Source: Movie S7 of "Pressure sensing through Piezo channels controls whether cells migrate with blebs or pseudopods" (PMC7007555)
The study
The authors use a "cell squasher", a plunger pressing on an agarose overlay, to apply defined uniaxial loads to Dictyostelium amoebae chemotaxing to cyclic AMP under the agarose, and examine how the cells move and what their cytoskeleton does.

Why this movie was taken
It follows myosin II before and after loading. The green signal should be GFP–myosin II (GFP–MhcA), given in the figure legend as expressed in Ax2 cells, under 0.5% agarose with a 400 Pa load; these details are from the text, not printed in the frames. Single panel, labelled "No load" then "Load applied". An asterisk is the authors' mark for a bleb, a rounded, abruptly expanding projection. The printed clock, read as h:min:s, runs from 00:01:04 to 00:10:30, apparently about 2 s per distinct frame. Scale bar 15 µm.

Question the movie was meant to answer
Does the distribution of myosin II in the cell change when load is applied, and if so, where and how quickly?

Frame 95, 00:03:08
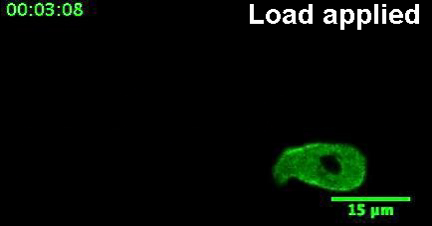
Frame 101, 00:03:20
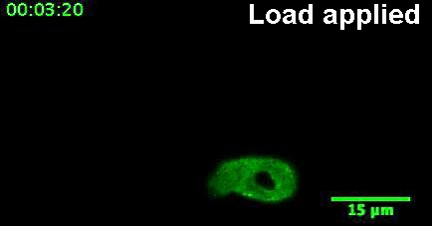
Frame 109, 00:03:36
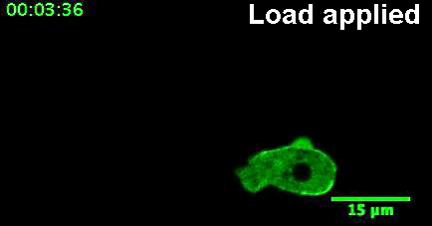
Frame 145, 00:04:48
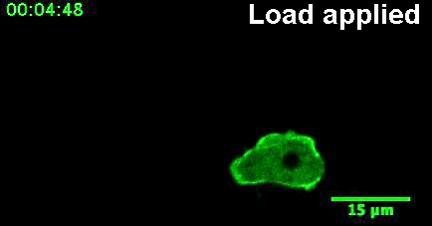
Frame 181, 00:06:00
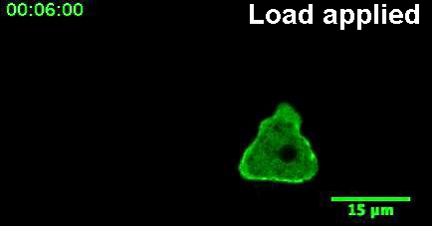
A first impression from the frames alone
Clear blebbing starts before cortical myosin II rises above its unloaded level. Seen: the first unmistakable dome appears between 00:03:34 and 00:03:36, when the notes put the rim at about 1.1 times the cytoplasm, inside its unloaded range. The rim passes that range only around 00:04:48 and peaks at 00:05:00-00:05:30, after two domes have formed and merged. Known: myosin contraction can raise the pressure that drives blebs. Inference: a global rise in cortical myosin above baseline may not be needed to start blebbing here. The press itself, or weaker membrane-cortex attachment, could start it, and recruitment could partly follow blebbing. Defocus from about 00:03:14 to 00:03:34 could hide an earlier transient, and local recruitment was not measured.

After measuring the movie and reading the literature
One squashed cell blebs before myosin visibly rises
In the one squashed amoeba that could be measured, the first clear blister appeared while the motor protein myosin II at its edge was still within its resting range, and the strong build-up around the whole edge came later.

A Dictyostelium cell carrying GFP-myosin II is pressed, blebs, and gathers myosin at its edge. Which comes first? This can be answered for one cell only, and the cause cannot be tested in this file.

I measured the rim against the cytoplasm along 120 radii. Before load the ratio drifted from 1.33 to 1.53 and never passed 1.60. The first unmistakable dome is in frame 109 (clock 3:36), with a faint bulge one frame earlier. The ratio was then 1.38, and 1.28 over the half of the rim away from the dome. The whole rim passed its unloaded maximum at frame 143 and held near 1.88 in frames 147-165. The first reader's order is right.

Defocus was the main worry. Edge blur at frames 112-120 matches the unloaded frames, and high-rim frames blurred to the level of frames 84-96 still gave 1.62-1.76, against 1.20-1.34 in the movie. A large lasting transient is unlikely; frames 105-107 are nearly blind.

Several measurements limit the claim. Only 2 of 13 outline jumps precede frame 143, and jumps were more frequent after it, as expected if recruitment sustains blebbing. Bleb-side myosin was already rising when the second dome opened, so only the first dome clearly precedes every measured rise. Local myosin before 12 jumps rose in 4, fell in 4 and stayed flat in 4; that neither shows nor excludes a local trigger. After the first two domes their sites became very bright, but local signal was higher afterwards in only 7 of 12 jumps, so refilling of blebs is not a full account of the rise.

The meaning is narrow. Myosin-null cells do not bleb under load, so myosin is needed; what was not seen here is a prior rise in its amount around the whole rim. Motor activity and membrane-cortex attachment were not measured.

The paper already shows this sequence. Fig 4A appears to be the same cell, mirrored, with a weak rim at the first dome and a strong rim later. Its group curves put blebs at about 7-10 s and myosin at baseline at about 7 s and raised at about 14 s; the text calls this the same timescale. The group mean peaks at about 25-30 s, so this cell is slow. The clock overstates the lag: 68 s printed, probably 17-25 s.

No other opened movie shows both myosin and load-induced blebs (0 of 4; S12 and S13 not analysed). The nearest outside paper, on 51 blebs in steady blebbing, reports local myosin accumulation before blebs, which argues against generalising from this cell. What remains new is one cell's timing.

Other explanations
(a) Myosin activity rose without more myosin at the rim (phosphorylation, calcium): about 25%; compatible with the pixels, untestable here. (b) A brief or local rise was hidden before dome 1: about 15%; the blur calibration argues against a lasting whole-rim rise up to about fr 104, but fr 105-107 are blind, dome 1's site was defocused, and 4 of 12 later sites did rise just before a jump (4 fell, 4 flat). (c) Flattening raises cytosolic GFP and lowers the ratio: about 10%; core intensity is about 110 unloaded and 109 at dome 1, so not sufficient alone. (d) Recruitment follows blebs as new cortex refills: may act alongside. For: local signal 2.36 and 1.97 at 15-20 frames after domes 1 and 2, bleb side first. Against: local signal was higher afterwards than before in only 7 of 12 jumps, and the non-blebbing lower rim also rises.

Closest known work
Nearest: PMC7007555 (source, opened): shows the same order in Fig 4A but describes a shared timescale. PMC9037949 (passages opened): Dictyostelium under 0.7% agarose, 51 blebs, 20 cells; myosin clusters and accumulation near bleb sites before initiation. That concerns single blebs in steady blebbing, not the response to a load step; it speaks against a general claim that blebs need no prior local myosin, and my weaker local test (13 jumps, no consistent peak) does not overturn it. PMC5051935 (passages opened): confinement raises cortical myosin up to 250% and blebs need myosin activity; no order in the passages read. PMC5532237 (abstract opening only, not opened): cell shape predicts bleb sites. Left as new: only the explicit per-cell timing of the first clear dome against the whole-rim rise, in one cell.

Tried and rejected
Defocus as the cause of the low rim at dome 1: rejected by matched edge blur and by blurring known high-rim frames; the two-dimensional blur is only a rough model of a focus shift. Repeated frames: none. Saturation: at most 38 pixels in sampled frames. Bleaching: slow, core about 110 to 97. Consistent local myosin peak before jumps: not found (4 up, 4 down, 4 flat of 12), a weak test because angles shift as the cell moves and some jumps are continuations of one bleb. Fig 4A matching: by eye only. Edge-blur values for fr 109 and one blurred frame failed in segmentation and were not used. Not run: a test in a second myosin cell (no such movie with blebs).

